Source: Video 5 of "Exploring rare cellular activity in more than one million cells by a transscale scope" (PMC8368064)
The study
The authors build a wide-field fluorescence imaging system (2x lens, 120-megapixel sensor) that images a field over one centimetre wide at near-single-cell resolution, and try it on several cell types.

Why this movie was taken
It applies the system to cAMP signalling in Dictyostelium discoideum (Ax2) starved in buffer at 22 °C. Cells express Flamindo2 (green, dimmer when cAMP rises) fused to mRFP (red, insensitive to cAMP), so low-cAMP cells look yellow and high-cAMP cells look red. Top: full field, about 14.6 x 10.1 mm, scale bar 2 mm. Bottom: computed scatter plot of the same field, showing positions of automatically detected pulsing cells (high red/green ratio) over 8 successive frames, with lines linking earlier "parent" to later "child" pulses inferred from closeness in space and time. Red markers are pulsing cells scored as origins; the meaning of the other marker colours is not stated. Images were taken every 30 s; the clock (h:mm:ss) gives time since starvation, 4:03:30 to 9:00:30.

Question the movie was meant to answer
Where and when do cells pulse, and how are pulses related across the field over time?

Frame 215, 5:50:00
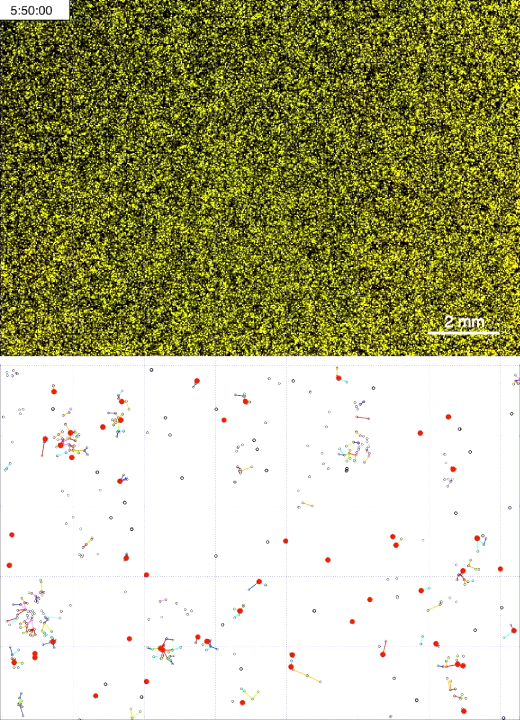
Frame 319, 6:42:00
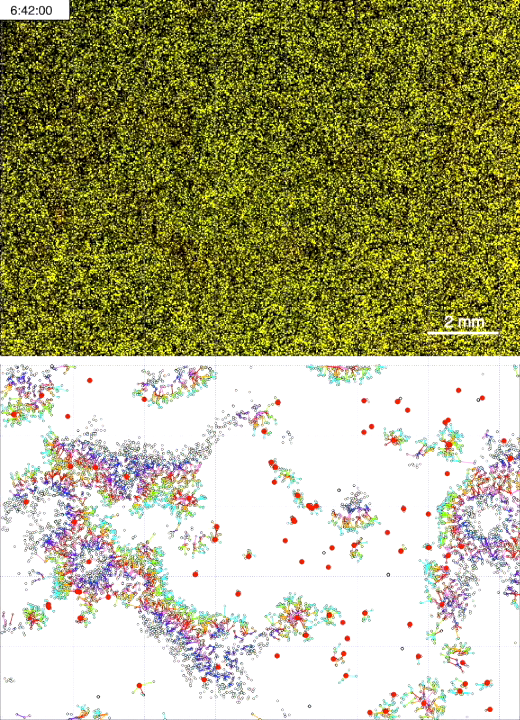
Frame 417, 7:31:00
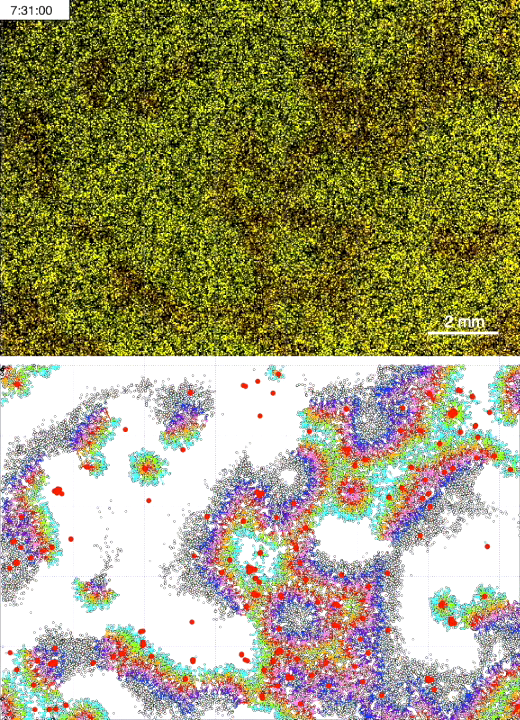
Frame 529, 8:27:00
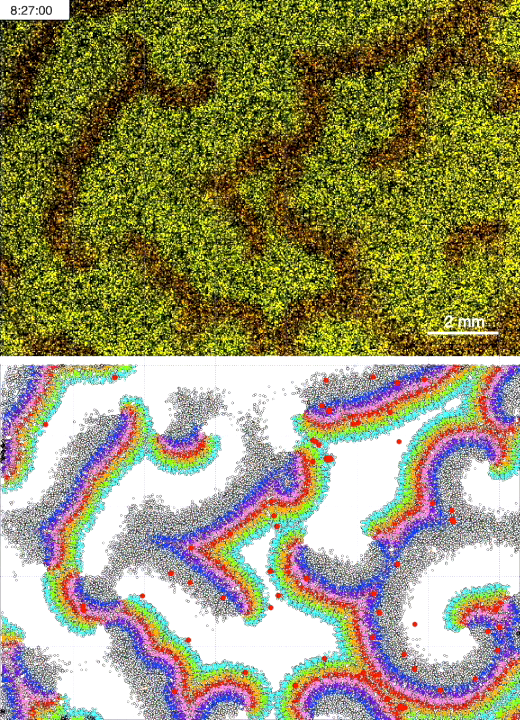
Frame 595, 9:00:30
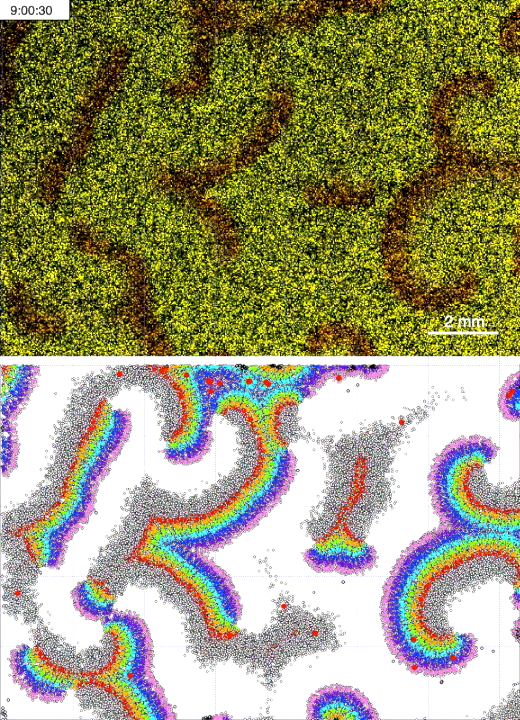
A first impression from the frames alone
A second focal site keeps launching rings after the upper-left ring source is lost. The sampled frames show small concentric bursts centred within a few tenths of a millimetre of one place at 7:10:30, 7:18, 7:31, 8:01 and 8:09:30. At 7:52 there is a ring with a silent centre there, and at 8:18:30 scored origins without a clear ring. In each burst the most recent pulses lie outermost, so it is a source and not a closing pocket. The estimated starts fit repeats about ten minutes apart, but most cycles are not sampled. The notes describe only the upper-left ring source, gone by about 7:53. This site would mean focal and spiral timing coexisted for about 15 to 25 minutes longer, and it gives a second case for testing capture by nine-minute spirals. It could be a true pacemaker patch, a tiny re-entrant circuit, or a spot repeatedly triggered by arriving fronts that the linking missed.

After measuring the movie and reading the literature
A slow pulse centre overrun by faster waves
One spot in a starving slime-mould layer launched seven cAMP rings about ten minutes apart, while neighbouring waves repeating slightly faster arrived earlier relative to it until they swept over it and the rings stopped.

Starving Dictyostelium cells relay pulses of cAMP. Early rings spread from scattered spots; later, spirals fill the layer. The reader saw a spot in the lower centre launching rings repeatedly and asked whether it was a pacemaker, a small circuit or a spot triggered by passing fronts.

What was not tested comes first. Nothing was perturbed, there is one specimen, and single cells cannot be followed at 28 micrometres per pixel. Cause is inferred from timing.

The observation holds. In the red/green ratio, without the authors' cell detection, the site fires seven times between 7:07 and 8:08, 10.2 minutes apart. In 7 of 7 cycles cells 0.56 mm away fire after the centre in all eight directions, and the disc around it is empty of detected pulses beforehand. It is a source. At 1.12 mm the picture is less clean: in the last cycle one or two directions already fire before it, because outside fronts are closing in.

The best explanation is that faster fronts overran it. The site's interval was longer than that of the right-hand front in 6 of 7 cycles. Its lag behind that front grew by about 12 frames, then stayed constant as it took on the fronts' interval, with no further ring after about 8:08. The drift is positive at all seven reference points tried, but its size varies from 1.2 to 1.7 frames per cycle. The rival that foci simply fade as cells mature is not excluded, because waves speed up and foci disappear across the field at the same time.

It is not the second focus: nine places recur. Of the other eight, four show a similar loss of leading directions and four do not, so capture is claimed for this site only. It is not one fixed pacemaker cell either: the founding spot jumped by more than 0.3 mm twice in six steps, and over eight foci stayed put in 11 of 28 steps.

The source paper shows the movie, counts wave origins and marks other new circular waves earlier, but none of Figs. 5, 6, S6 or S7 plots this focus. Its companion analysis (reference 51) was not available to me. An eLife study already states that frequent spirals override slower circular waves and argues against pacemaker cells. What remains is one tidy, cycle-by-cycle record of an expected event: real, but ordinary in kind.

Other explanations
1. Site triggered by arriving fronts, links missed (about 0.04). Against: centre leads at 0.56 mm in 7 of 7 cycles, disc empty, lag not fixed. For: in the last cycles a front is within 1.12 mm before the burst.

2. Tiny re-entrant circuit (about 0.04). Against: at least one 8-frame window without detected pulses before each cycle; closed contours. Not excluded at the scale of a few cells or for undetected pulses.

3. Focus stops because cells mature rather than because fronts arrive (about 0.15). For: all foci fade over the same hour while waves speed up. Against: the stop falls where the drift reaches its plateau.

4. Closing pocket or display artefact (<0.01). Pulses move outward in the ratio; compression blocks repeat every 30 frames, not 20.

5. Denser patch as cause: no support. Red brightness at eight foci 1.03 times local mean, p = 0.13; at this site 1.01; weak proxy.

6. One fixed pacemaker cell: largely against. At this site the nearest first-marked origin stays within 42 micrometres in 4 of 6 cycle-to-cycle steps, but jumps 312 and 355 micrometres in the other two. Over eight foci it stays in 11 of 28 steps (39%).

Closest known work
PMC10027319 (eLife 2023; opened, passages read), nearest. SAME: Flamindo2 imaging; circular waves arise from spontaneously firing cells; more frequent spirals override less frequent circular waves (citing Lee et al. 1996); spontaneous firing goes to zero; early-firing cells repeat with 60% chance; no individual pacemaker cells, though clusters may act as one. DIFFERS: circular-wave periods there vary (5-9 min). LEFT AS NEW: only a cycle-by-cycle timing record of one regular focus, seven rings at one place, up to its end.

PMC6408547 (Sci Rep 2019; opened, passages read). SAME: target centres with a range of frequencies, faster ones dominate. DIFFERS: simulation; centres sit in denser areas, for which I found no support.

PMC8368064 (source; opened): same data, this focus not analysed.

Lee et al. 1996: known only through citations in the above; not opened.

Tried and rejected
Capture as a rule for all foci: not supported; only 4 of 8 others show loss of leading directions. Density: no significant excess. Site as later mound: none obvious at 15 or 17 h by eye. Fixed pacemaker cell: founder spot changes. Origin recurrence one cycle later within 42 micrometres: density about 9 times that farther out, but similarly enriched (several-fold) near the same spot at 13-17 frames and more weakly at 23-27, so not specific. Chronic red cells: repeat origins lack a raised baseline. Frame 344 as an eighth ring: directions do not all follow.

